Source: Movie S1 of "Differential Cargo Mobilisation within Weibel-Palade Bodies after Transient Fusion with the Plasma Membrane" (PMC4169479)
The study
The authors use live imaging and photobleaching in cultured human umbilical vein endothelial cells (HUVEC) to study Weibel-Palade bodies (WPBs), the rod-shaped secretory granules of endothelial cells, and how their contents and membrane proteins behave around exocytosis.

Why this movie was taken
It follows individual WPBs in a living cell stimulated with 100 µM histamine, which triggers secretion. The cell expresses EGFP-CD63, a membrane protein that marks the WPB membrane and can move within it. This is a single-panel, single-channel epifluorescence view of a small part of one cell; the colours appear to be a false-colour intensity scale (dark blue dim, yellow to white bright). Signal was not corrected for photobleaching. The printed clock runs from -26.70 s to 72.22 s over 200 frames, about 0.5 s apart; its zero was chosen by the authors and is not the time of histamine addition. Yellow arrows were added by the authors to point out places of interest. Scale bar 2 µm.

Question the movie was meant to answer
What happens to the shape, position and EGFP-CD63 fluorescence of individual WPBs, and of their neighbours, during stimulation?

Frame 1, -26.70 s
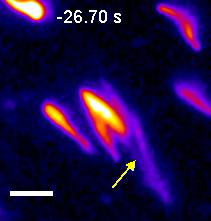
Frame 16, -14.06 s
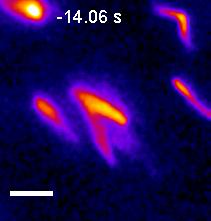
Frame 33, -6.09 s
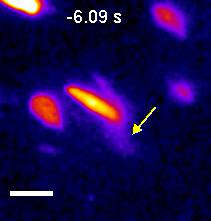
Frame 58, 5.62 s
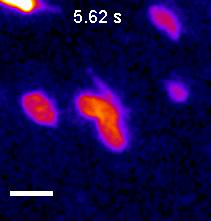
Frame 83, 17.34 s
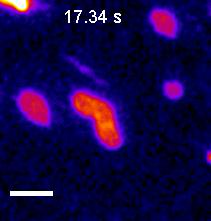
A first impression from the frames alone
An intact rod collapses first, then its EGFP-CD63 fills an already collapsed, nearly empty neighbour. Seen: the rod is straight until just before 0.00 s (frame 46), when it is shorter and broader. The faint body then brightens and appears as a thick lobe by 2.81 s, and the two lobes are similar by about 5 s. Earlier notes report a constant pair total within a few per cent. Established: CD63 moves in WPB membrane, and sequential WPB fusion with CD63 transfer has been read as cumulative exocytosis (PMC5558267). Inference: an unfused granule joined a previously exocytosed one. The direction is striking: label moves into the older structure and does not visibly leave the pair, and the diffuse older body becomes a well-defined thick lobe. Collapse before label equilibration suggests that protons exchange faster than membrane protein. Separate plasma membrane fusion with the rod bending over its neighbour is a less likely alternative.

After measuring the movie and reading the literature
Fresh granule fills an already-fused neighbour with label
In one filmed event, a bright rod-shaped storage granule collapses and within about five seconds shares its membrane label with a dim neighbour that had collapsed earlier, which is the very event the authors filmed, plotted and explained as one granule fusing with another that had already fused.

When a Weibel-Palade body opens to the outside, it changes from a rod to a rounded sac. The question was whether the bright rod in this movie opened into a neighbour that had already collapsed, and whether its membrane label then moved into that neighbour.

What is seen, in one event, agrees. The rod is steady until frame 45 and suddenly shorter and broader at frame 46 (65 to 53 px long, 18 to 22 px wide). The faint body at its lower end has not brightened in that frame. It starts to rise in the next and gains threefold with a time constant near 2 s, while the rod falls to 56%. Points further down fill later, 0.84 to 1.89 s over the first five stations; the outermost breaks the order. The pair shows no net loss: relative to an untouched granule it changes by +1 to +6%, depending on the region, after a one-frame dip of 6%. A ring around it does not brighten, although the same ring does when the compound disperses later.

Two other collapses in the field serve as comparisons, and neither filled the faint body. The left rod collapsed alone, and the V's dim arm faded right beside that body. Collapse nearby is therefore not enough.

Fusion between the two granules is the best account, but no bleaching, content marker or 3D view tests membrane continuity here. Two measurements leave room for movement of the bodies: the lower lobe lies about 0.25 um from where the faint body was, and the spread is quick. A rod bending over its neighbour, or two granules joining where the older had never reached the surface, are less likely but not excluded. The first reader's proton remark fits the paper's discussion, but a one-frame lag without a pH marker cannot test it.

None of this is new. It is the subject of Movie S1. The authors set time zero to this fusion, show it in Fig 4B, plot both lobes in Fig 4D and describe the same transfer. They report 18 events in 14 of 50 cells; only this one can be checked here. A later paper cites it and adds electron microscopy.

One lead remains. A crude tube model of the spread needs about 0.37-0.58 um2/s, against 0.11 in Table 1 and 0.29 in the paper's example. Membrane flow during swelling is one possible reason; movement of the lobes or the simple model are at least as likely.

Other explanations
1. Rod fused separately with the plasma membrane and bent over its neighbour: about 8%. For: the lower lobe shifts by about 0.25 um, the spread is quick, and half-rise is later with distance, as a moving front would also give. Against: all seven stations start rising in the same frame (47), a gradient flattens in place, no halo and no loss for 25 s.
2. Fusion between granules where the older body had never reached the plasma membrane ('secretory pod' type): about 6%. For: no marker in this movie shows earlier fusion. Against: WPB 1's abrupt collapse and signal loss from frame 7, itself confounded by overlap.
3. Focus, drift or EGFP brightness change: about 1%. For: the 6% dip at frame 46. Against: the lobes change in opposite directions and the left granule does not follow. EGFP is expected to face the cytosol (established knowledge), so lumenal pH should not brighten it.
4. The V's dim arm supplied the label: not supported; it had faded about 20 frames earlier with no gain in the faint body.

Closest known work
PMC4169479 (source; opened, passages and figures): same event, same reading, same direction, with a plotted time course. Nothing in the finding is left as new.
PMC5558267 (opened at relevant passages): electron microscopy of apparent cumulative WPB fusion (about 10% of fusing WPBs in control conditions, more at pH 5.5), with the most collapsed structure next to the plasma membrane; cites the source for CD63 transfer and notes 'secretory pods' as another route. Differs: fixed cells, no label transfer followed.
PMC5681557 (mast-cell compound exocytosis; abstract opening only): same class, other cell.
PMC9167223 (tip-end WPB fusion with the plasma membrane; abstract opening only).
PMC11580022 (membrane tension and flow; abstract opening only): relevant only to the speculative flow reading.

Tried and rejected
Focus, drift, bleaching and saturation: rejected by left-granule control and unsaturated peak. Transfer from the dim V arm: timing is wrong. Leak to the plasma membrane at 0 s: not seen by a ring test that does detect the later loss. Proton-before-protein order: lag of one frame or less, once, no pH marker, so untested. Exact coincidence of the faint body with the final lower lobe: I claimed this at first; outlines differ by about 5 px, so it was withdrawn. Conservation 'within 2%': widened to a change of +1 to +6% depending on region. Axial profile totals: discarded because the pre-event rod lies partly outside the band.

